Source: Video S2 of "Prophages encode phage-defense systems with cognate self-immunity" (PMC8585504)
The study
The authors examine BstA, a protein encoded by the prophage BTP1 carried by Salmonella Typhimurium strain D23580, and test what it does when other phages infect the bacteria.

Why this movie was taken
To follow a small number of infected cells among many uninfected ones. Left panel, BstA+: D23580 Δtsp-gtrAC, with native BstA. Right panel, BstA−: the same strain with two stop codons in bstA. The tsp-gtrAC deletion allows P22 to attach efficiently. In each panel, cells infected at MOI 5 with P22 Δc2 P-mCherry (an obligately virulent P22) were washed and mixed 1:1,000 with uninfected cells of the same genotype, then placed on an M9 Glu+ agarose pad, where phages move only locally. Grey is phase contrast; red is mCherry expressed from the phage genome, reporting phage replication. 20X objective, 37°C. Frames are 5 min apart; the printed clock (h:min) runs from 00:00 to 05:45. No scale bar is visible in the frames shown.

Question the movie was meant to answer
What happens to the cells and to the red signal over time in each population, and does this differ with and without functional BstA?

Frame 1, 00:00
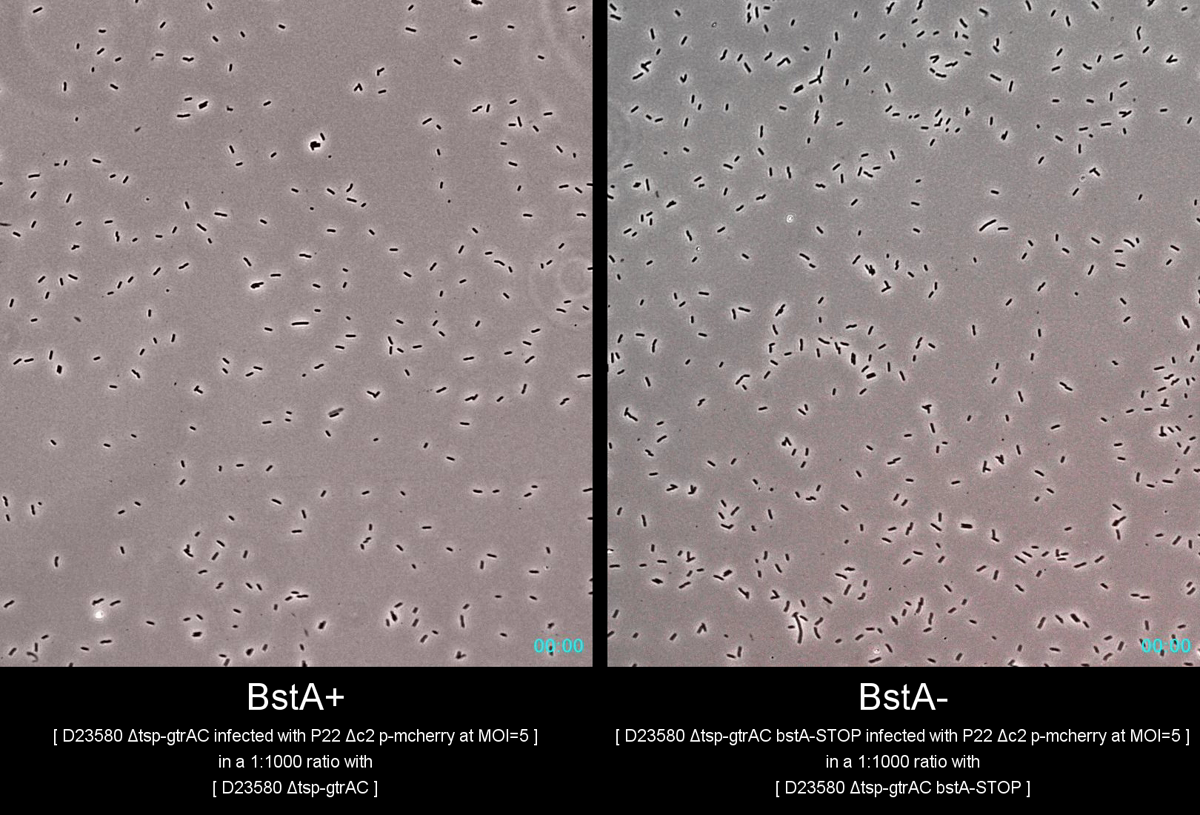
Two lawns-in-the-making of *Salmonella* Typhimurium D23580 have just been placed on nutrient agarose, each seeded with about one P22-infected cell per thousand. P22 recognises the O-antigen of the lipopolysaccharide, injects its DNA and, lacking the c2 repressor, cannot settle into lysogeny. In a permissive cell it should replicate, express mCherry from its genome, lyse the host and release virions. On agarose these diffuse only to nearby cells, so a successful infection should spread outward from its source. The experiment asks whether BstA, supplied by the resident BTP1 prophage, changes the fate of the first infected cells, and so of their neighbours.

At this point both populations are mostly isolated short rods, with a few pairs and small clumps, so microcolony growth has barely begun. No cell in either panel stands out with mCherry; the diffuse haze in the BstA− field lies between cells as well as over them, so it is background rather than phage expression. The seeded cells therefore cannot be identified, and with only a few hundred bacteria per field there may be one or none. A pale, low-contrast cell in the BstA+ close-up is probably already damaged, but nothing ties it to phage. The BstA− field starts denser, which matters because closer hosts would ease local spread.

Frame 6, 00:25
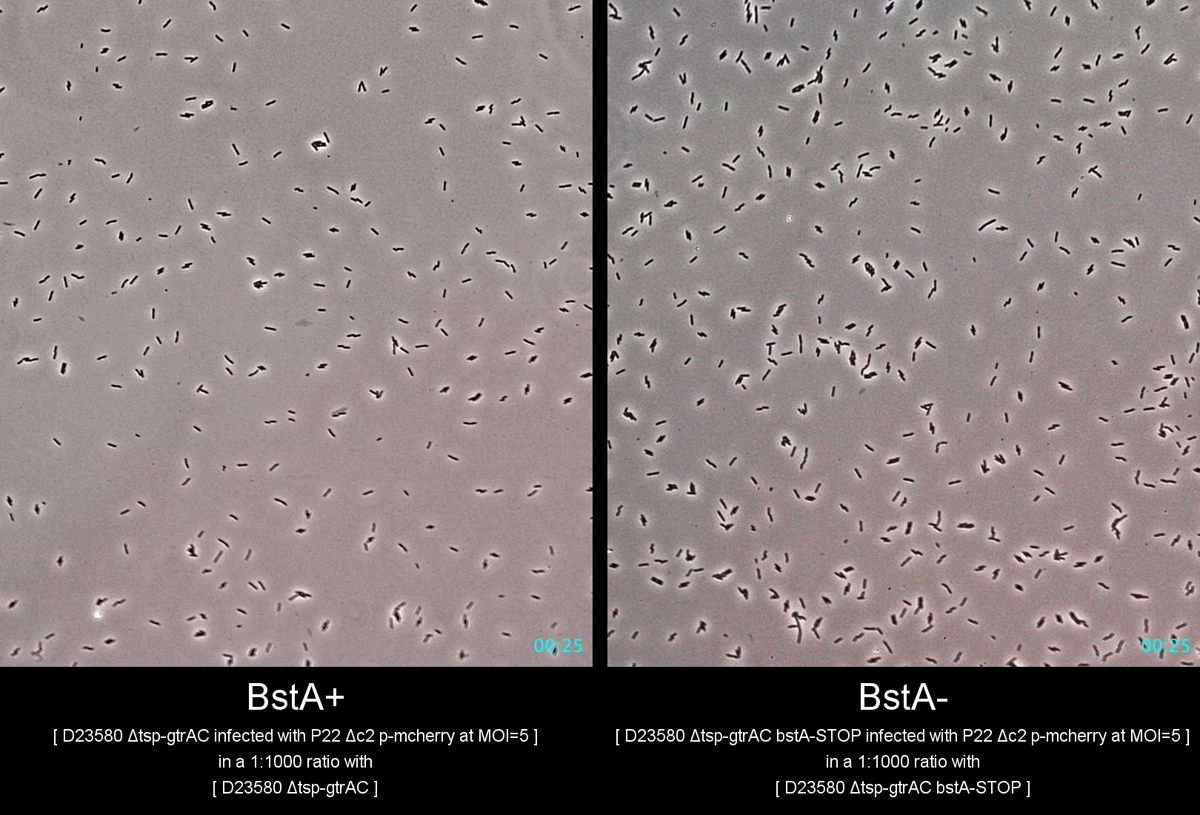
The uninfected majority of both populations has started growing: rods lengthen, and many single cells now appear as short, offset pairs as daughters divide and slide alongside each other. The hosts available to any released phage will therefore keep increasing.

The clearest events are two deaths, one in each population. In the BstA− population, an ordinary short rod below the central cluster is phase-dark at 00:15 and a pale ghost by 00:20. In the BstA+ population, one unusually long rod near the middle of the field stays dark through 00:20, then is a pale smudge by 00:25. Such abrupt loss of dense cytoplasm indicates lysis within five minutes. Neither cell lengthens beforehand while most neighbours do, as expected of cells already committed to phage production, and neither shows mCherry. One such cell in a few hundred, at nearly the same time in both fields, is about what a 1:1,000 seeding would give, so these are probably the seeded P22-infected cells. In the study's companion movie at high MOI, infected cells lyse whether or not they carry BstA. Spontaneous induction of BTP1 is a real alternative, since it is estimated to lyse about 0.2% of D23580 cells (PMC5322425).

Neighbours of both ghosts remain intact, so it is too early to judge whether either cell released infectious phage.

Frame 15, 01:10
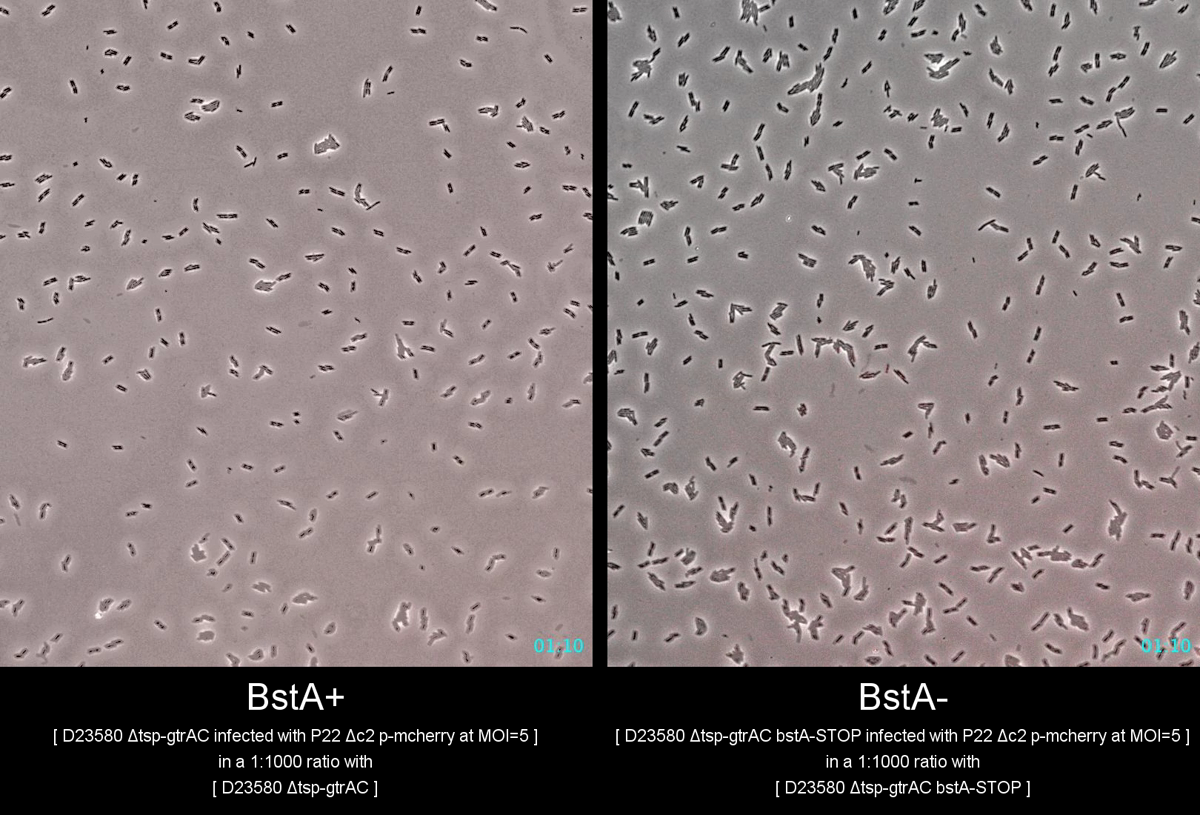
P22 has completed a first round of transmission in the BstA− population, while the BstA+ population shows none. Most cells in both fields still grow without hindrance: single rods and pairs have become side-by-side packets of about two to four cells, and larger clumps small one-layer microcolonies. The paler interiors of these colonies are not lysis: tightly packed cells lose phase contrast, and their outlines keep expanding.

In the BstA− population, rods around the cell that lysed by 00:20 turn into ghosts, the first by 01:00 and at least four by 01:10, all within about ten cell lengths of it. No comparable cluster of lysis appears elsewhere in the field. The delay of about 40 to 50 minutes fits adsorption, replication and lysis, so that first cell was probably the infected founder and its burst infected these neighbours. They lyse with almost no mCherry; only around 01:10 does faint mCherry emerge in a few nearby rods still intact.

In the BstA+ population, the cell that lysed by 00:25 persists as a fading ghost, while neighbouring cells keep dividing. After the same delay, none has lysed or gained mCherry, which argues against a productive burst there. The low-contrast cell noted at the start has not grown, consistent with it being dead.

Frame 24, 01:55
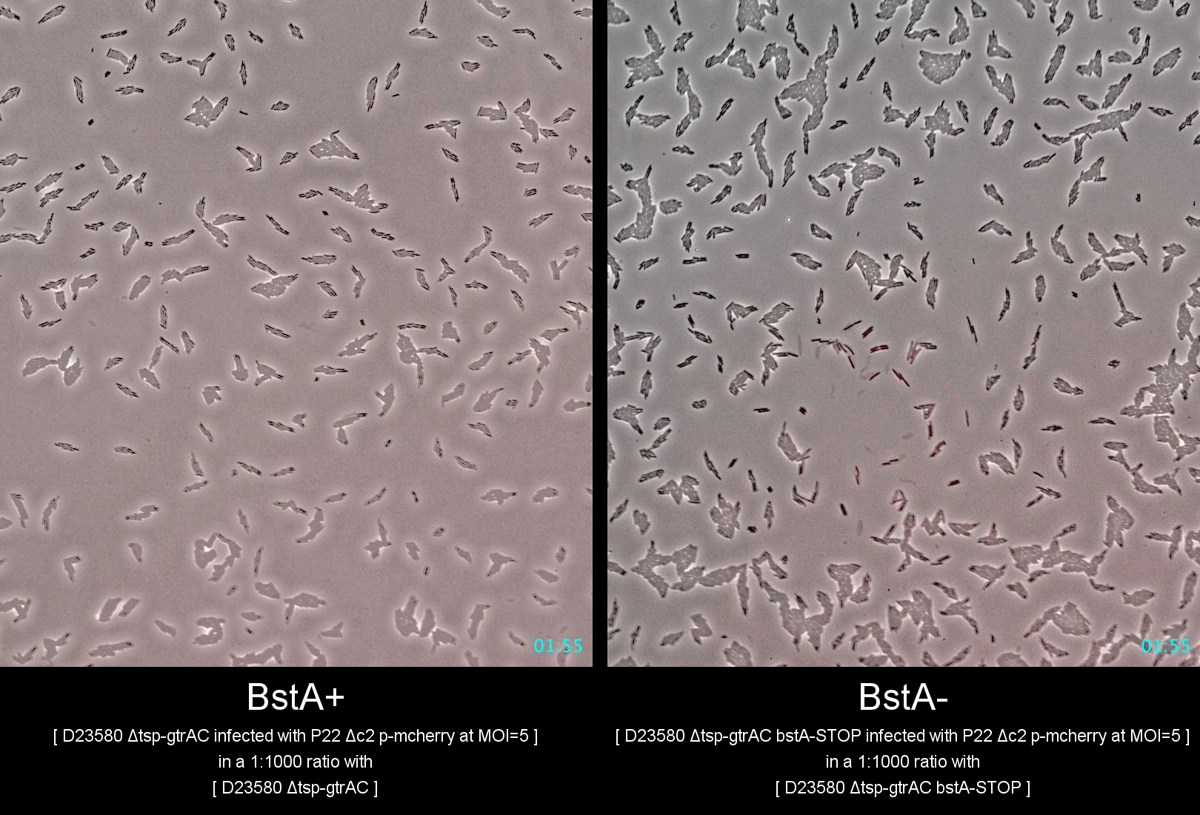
P22 is now replicating and spreading through the BstA− population in successive rounds, and phage gene expression has become visible. mCherry, barely detectable at 01:10, strengthens from 01:15 to 01:20 inside a few separate rods around the original ghost, including one in each of two small neighbouring groups and a cell beside a small colony. These rods brighten until 01:35, one having lost its signal by 01:30. By 01:40 all the remaining bright ones have lost theirs together, and pale ghosts lie in their place or beside surviving sisters, as expected if they lysed. Such near-synchrony suggests they were infected at about the same time. By 01:50 to 01:55 more cells around the same area express mCherry, probably a further round of infection by locally released virions. The affected cells mostly remain thin rods or loose groups, while distant microcolonies keep expanding.

BstA+ microcolonies keep growing without cell-confined mCherry or lysis, even around the cell that lysed 90 minutes ago. Over the same time the BstA− founder's neighbourhood has gone through more than one cycle of killing. This strengthens the case against a productive burst in the BstA+ field, but does not prove that its lysed cell was infected.

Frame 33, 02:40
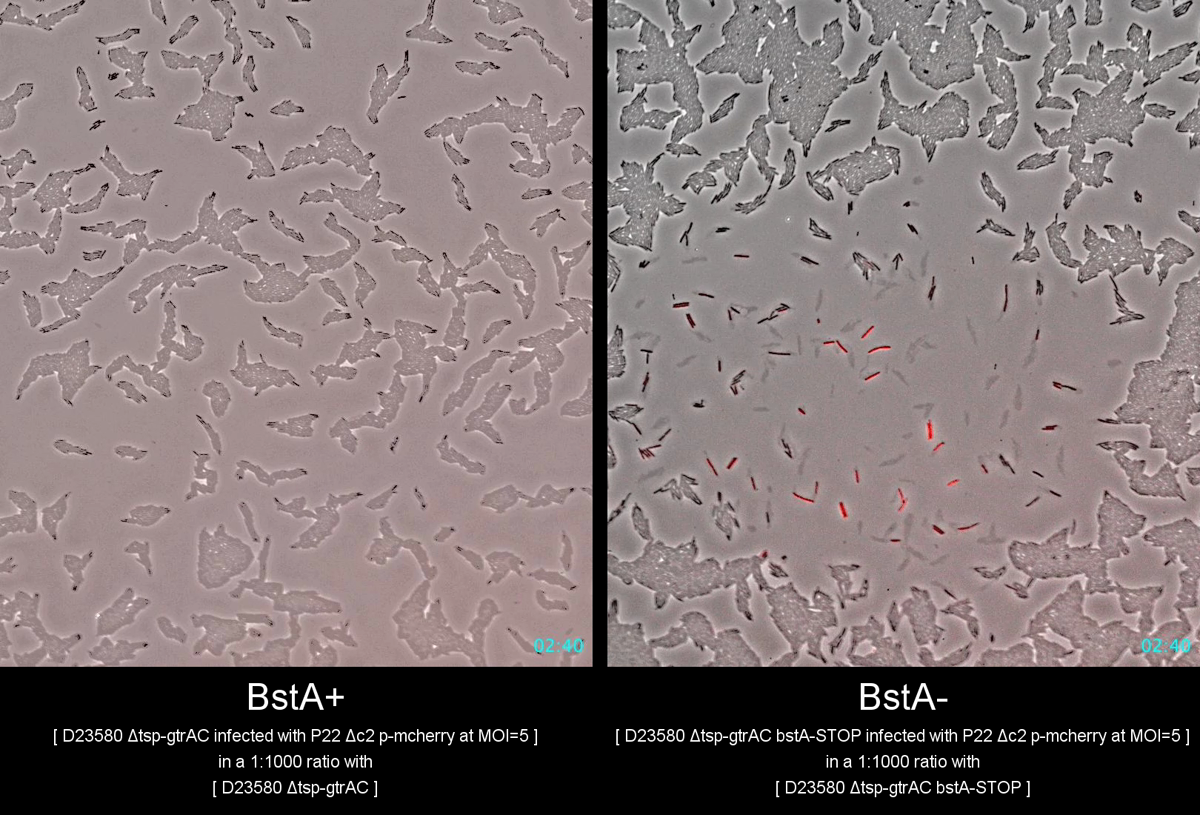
P22 is now forming a plaque in the BstA− population. Lysis has spread outward from the early foci: around the central gap, small colonies that were intact at 01:55 thin to a few rods or become pale ghosts, some by 02:10 and more by 02:40. Infected rods stop multiplying, so the centre empties while colonies beyond the front keep growing and merging. This fits successive bursts infecting neighbours by local diffusion.

mCherry brightens strongly in scattered rods, but many others become ghosts after little or no visible signal. mCherry probably matures too slowly to mark fast-lysing cells, so it undercounts infections and the brightest rods are those that lyse late. Several, including one near the plaque centre, stay intact and bright from about 02:10 to 02:40, so the rapid lysis I described earlier is not universal; why they persist is unclear.

BstA+ microcolonies keep expanding and fusing, with no cell-confined mCherry or clearing. That fits BstA blocking phage spread, provided an infected cell was present in this field.

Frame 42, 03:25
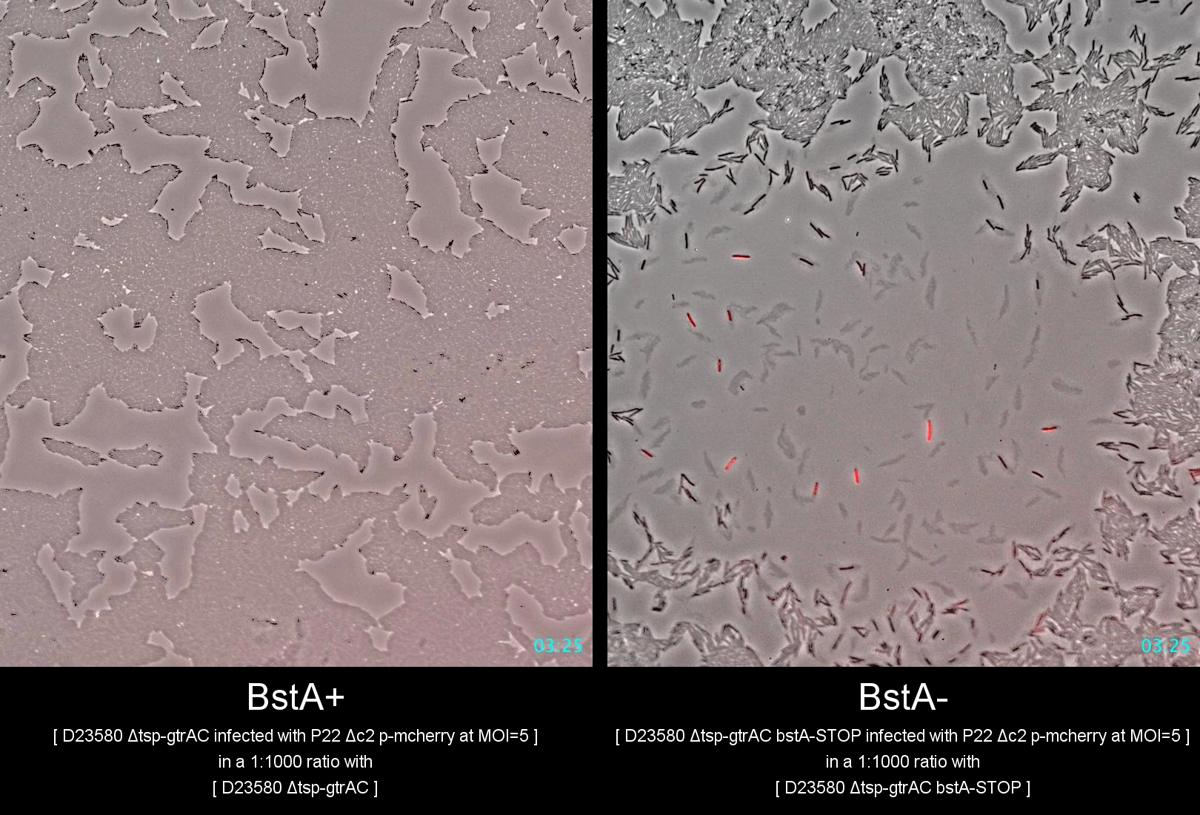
P22 has now spread from the cleared centre into the dense colonies around it in the BstA− population. These colonies looked healthy and were still growing at 02:40. From about 02:55 to 03:00 the ones bordering the plaque open up into separated dark rods with pale gaps between them, first along the lower edge and in the nearest upper colonies, and by 03:25 the sheets farther up are loosening too. Scattered cells are probably lysing within each sheet, releasing virions among tightly packed hosts; faint mCherry in many lower-edge rods supports infection there. The dark and bright mottling that appears in the far upper colonies by 02:50, before gaps open, is more likely cells buckling into a second layer than lysis.

In the centre, ghosts now greatly outnumber intact rods. Most cells that were bright at 02:40 have since disappeared one by one, so many of the persisters were late lysers. The brightest object near the centre is a pair lying side by side: one sister is lost at 02:55 and the other stays bright, so even sisters touching each other lyse at different times.

BstA+ microcolonies have fused into a connected lawn with sizeable gaps still open, with no cell-confined mCherry or plaque. This is consistent with BstA stopping the epidemic, although no infected founder has been confirmed here.

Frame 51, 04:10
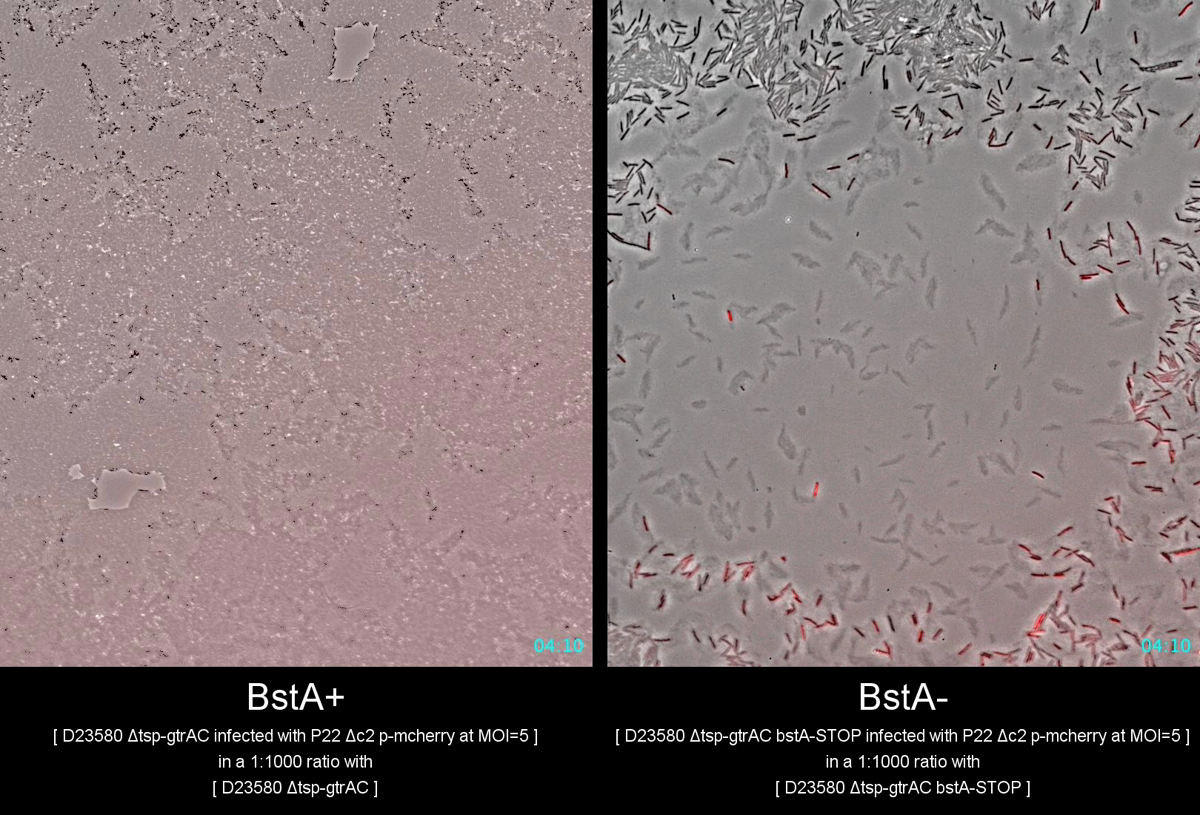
P22 is now consuming the colonies bordering the BstA− plaque. The lower-edge rods that were only faintly mCherry-positive at 03:25 brighten steadily, and positive cells become common along the right margin, beside fresh ghosts; distinguishable positive cells or clumps rise from about 20 to more than 80. Rods also thin out in the upper colonies, where small groups at the edge of the clearing have become pale remnants; most surviving rods there show little mCherry, so they may be recently infected or not infected. Many positive rim cells remain intact, suggesting slower lysis than in the early foci, perhaps because growth is slowing. In the centre, late lysers keep disappearing: the surviving sister of the bright pair is gone by 03:45, and of the bright cells only a few remain, including one well to the side of it that is still gaining mCherry.

The BstA+ population has closed almost all its gaps. The dark and bright speckling that begins centrally and spreads is probably cells buckling into a second layer under crowding, since no ghosts or clearings follow. The broad haze is not cell-confined, so it does not demonstrate phage replication. The lawn continues to fit BstA protection at population level.

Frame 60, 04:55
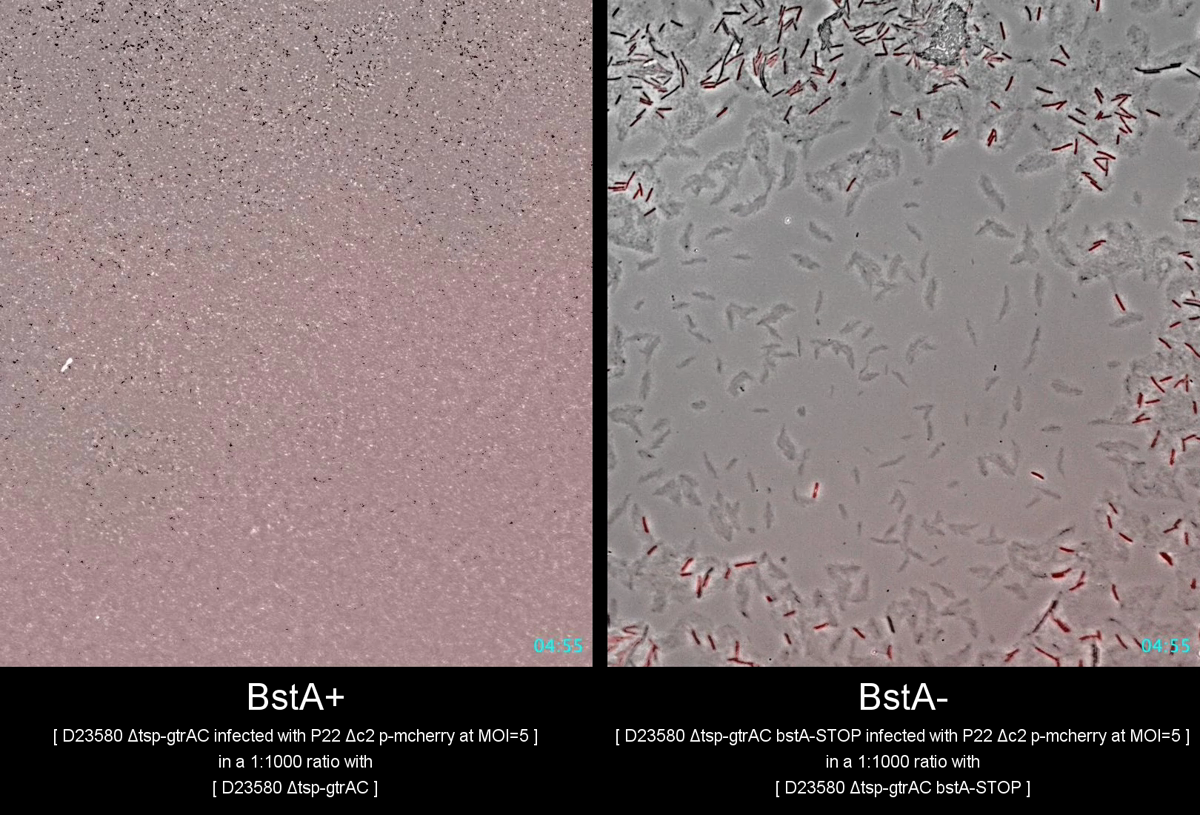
P22 is finishing off the BstA− colonies around the plaque. Along the lower and right rims, the mCherry-positive rods drop out a few at a time, leaving merged ghosts and granular debris, so the slow-lysing cells seen at 04:10 were mostly delayed rather than spared. In the upper colonies, sheets thin into scattered rods while many survivors become mCherry-positive, most clearly after about 04:40. This answers my earlier doubt: many of those unlabelled rods were probably already infected, or became so soon afterwards. A few dark rods, including a long filament at the upper right, still show little signal; they could be uninfected, late-infected or resistant. Within one upper colony a compact, rough-textured patch with little mCherry holds together while the rods around it loosen and turn positive. The isolated bright rod left in the cleared area stays whole, but its mCherry falls to about half while a pale gap shows at mid-cell; it is not dividing, and slow leakage, protein loss or bleaching could explain the decline.

BstA+ cells have grown into the last gaps, closing them by about 04:30, and the speckled, probably multilayered texture now spans the lawn. No clearing follows, so there is no sign of an epidemic, though crowding could now hide isolated lysis.

